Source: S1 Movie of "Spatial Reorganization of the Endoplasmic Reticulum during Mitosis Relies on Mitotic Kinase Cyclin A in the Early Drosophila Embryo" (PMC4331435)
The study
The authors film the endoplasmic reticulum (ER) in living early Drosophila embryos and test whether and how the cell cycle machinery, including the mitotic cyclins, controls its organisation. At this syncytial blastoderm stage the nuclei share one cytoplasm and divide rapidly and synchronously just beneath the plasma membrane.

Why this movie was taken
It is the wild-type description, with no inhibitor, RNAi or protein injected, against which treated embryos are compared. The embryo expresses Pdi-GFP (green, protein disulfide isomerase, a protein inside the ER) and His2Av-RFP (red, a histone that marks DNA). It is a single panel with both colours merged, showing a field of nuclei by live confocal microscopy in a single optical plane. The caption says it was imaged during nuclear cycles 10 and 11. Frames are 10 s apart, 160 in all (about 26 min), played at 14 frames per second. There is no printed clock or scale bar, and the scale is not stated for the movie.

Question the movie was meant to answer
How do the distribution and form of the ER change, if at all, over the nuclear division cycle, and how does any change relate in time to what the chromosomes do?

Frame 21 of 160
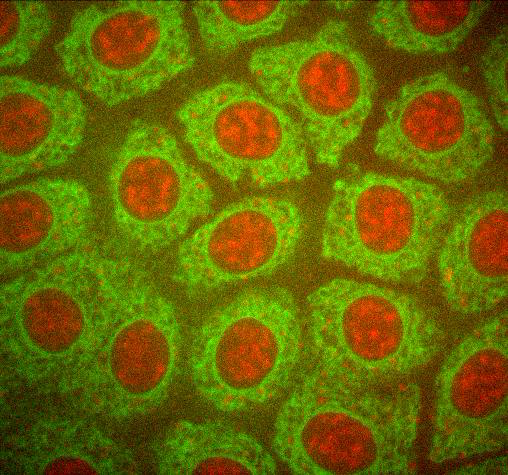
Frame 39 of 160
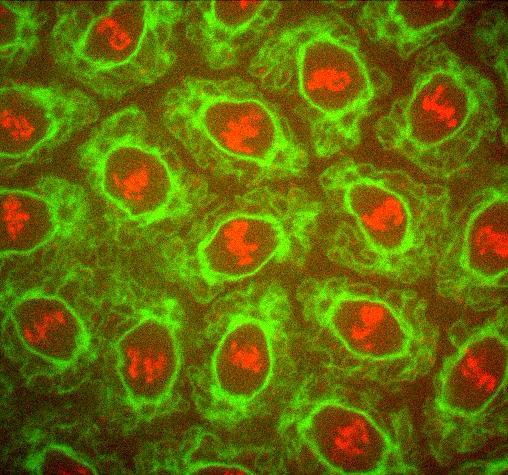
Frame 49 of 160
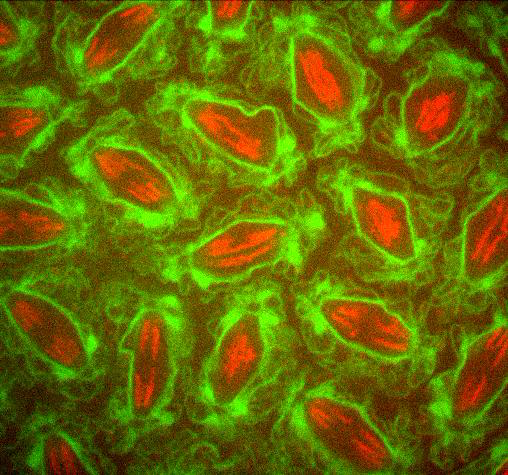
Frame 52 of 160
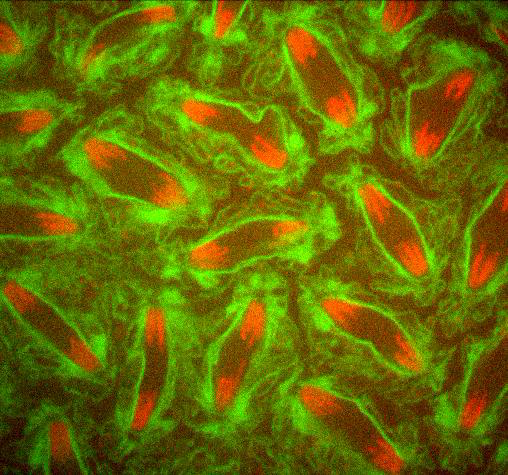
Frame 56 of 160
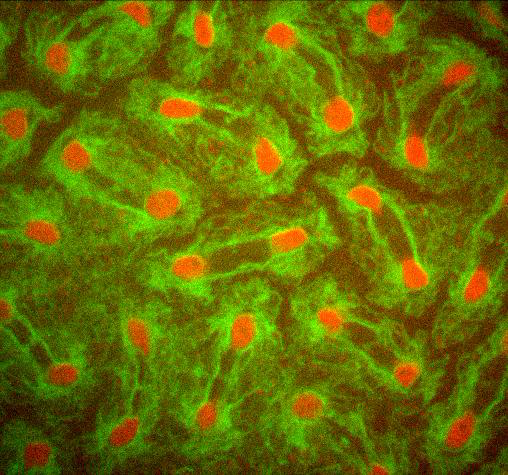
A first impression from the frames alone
Nuclei whose ER territories barely separate still gather ER at the envelope and poles on time. Seen: by frames 19-23 most nuclei sit in ER islands bounded by broad lanes, but lower-left nuclei remain joined by Pdi meshwork. By frames 28-50 these same nuclei have a sharp rim, dents, a spindle envelope and polar Pdi patches at about the same time as the others. Inference: clearing ER from between nuclei is not needed for gathering it at the envelope and poles, so the movie contains its own natural control for a two-step view. The alternative is also informative: if the plane simply lies deeper there, lanes exist only near the cortex and are not a true partition of the ER.

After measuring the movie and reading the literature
ER gathers on time where gaps form late
In one fly embryo, two neighbouring nuclei show no visible ER-free gap between them when mitosis starts and only a weak one later, yet ER gathers around both of them about when it does elsewhere; whether the gap was really missing, or just lay outside the single image plane, cannot be told.

The test that would settle this, comparing lanes at the same depth below the surface, cannot be run on this file: it is one optical plane. The statistic I first used in its place failed its control.

What is seen is narrower than the first reader wrote. As a fly embryo enters mitosis, ER clears from between nuclei, leaving dark lanes, and gathers at the envelope and then the spindle poles. Two of 13 measured nuclei, lower-left #13 and #15, show no lane between them at frames 16-24 (trough 1.06-1.09); a weak one begins at about frame 28 and reaches 0.64 by 48. A path-following measure agrees: 1.11 at f19-23, highest of 16 pairs. But it also finds 14-18 (1.05) and 16-18 (0.93) joined, so the corner is not unique, and #15 has lanes on two other sides. Both nuclei dent, shrink and build a rim at times and strengths inside the range of the rest. The patches at #13 come at f36, when a partial lane already exists, so for that nucleus only dents and rim come about before or as the lane opens. Across 13 nuclei lane depth predicted neither rim nor patch, a test able to catch only large effects.

Cause is untested. I lean, at about even odds, toward plane of section: furrows are reported as 2 um deep in interphase and 6-9 um in metaphase, and in S4 separated anucleate caps at the edge surround a joined centre. Against this, S4's edge-to-centre trend (rho -0.78) appears just as strongly in frames with no lanes (rho to -0.83); nuclear section area neither singles out these nuclei nor predicts lanes; and in cycle 11 the same corner makes normal lanes. A true local delay of clearing is nearly as likely.

Other movies give limited help. S4 centre nuclei form rims in joined ER, but their polar patches come after lanes. S3 makes lanes without gathering, also visible and undiscussed in Fig 4C. S6 cannot count: the paper's own Fig 8 caption reports no ER gathering at its poles.

Fig 1A is this same field with #13 cropped out; the buffer control shows a similarly part-joined lower-left edge; the LacI control shows full separation. The nearest paper opened, PMC6932760, removed actin cages and found ER gathering normal in 3 embryos, which already makes the broad point. What remains is one natural example in one embryo, of modest value, and a caution that lanes in one plane do not measure partition of the ER.

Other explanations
1. Lanes truly late or incomplete there at all depths, with gathering unaffected (35%). For: same nuclear section area; the 13-15 lane does appear, some 80-120 s late; cytochalasin D embryos lacking actin cages gather Rtnl1-ER normally (PMC6932760). Against: one plane; 13-15 is one pair.
2. Close pairs share an ER island (13%). For: 13-15 is 94 px apart and 4-7, the closest match (92 px), is also late; trough weakly follows spacing (rho -0.34, p 0.04, 35 pairs that are not independent). Against: 14-18 (119 px) and 16-18 (128 px) are joined too; 1-6 (108 px) has a deep lane; #13 also lacks lanes where it has no near neighbour.
3. Dim corner hides lanes (2%). Against: #17 equally dim, deep lanes. The lane ratio does have a field-position bias, but it makes lanes look deeper toward the edge, the wrong direction.
4. Late mitosis there (under 1%). Against: dents at f27-28.

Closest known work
Nearest, opened by passages: PMC6932760. Cytochalasin D, which removes actin cages, left Rtnl1-GFP organisation at poles and perispindle normal (N=3). Same idea, tested by perturbation; differs in marker and in not scoring ER-free lanes. What is left as new here is only that two unperturbed neighbours with a late, weak lane gather Pdi on time.
PMC4359736 (opened by passages): furrows 2 um in interphase, 6-9 um in metaphase; no ER timing.
PMC10690056 (opened by passages): Rab1 loss over-accumulates polar ER with furrows little changed; dynein factors contribute.
PMC9671068, PMC4554919, PMC6713755: abstract openings only; ER at spindle poles, astral microtubules in partitioning.
Bobinnec 2003 and Frescas 2006: not opened, known from citation and memory.

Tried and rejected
S4 radial correlation, first offered as support, withdrawn: pre-lane control frames give the same rho. Nuclear section area as depth gauge: no significant relation. S6 as a case of polar gathering without lanes: withdrawn because the field is abnormal and Fig 8's caption says poles lack ER. 3x3 tile index: coarse, rates the dim corner 0.60 before lanes, misses pair 13-15, uninformative in S4 after f10. Line troughs for 4-7 and edge pairs are unreliable. #18 dent time and #2, #10 rim times come from poor contours. Vignetting and late mitosis rejected as causes.

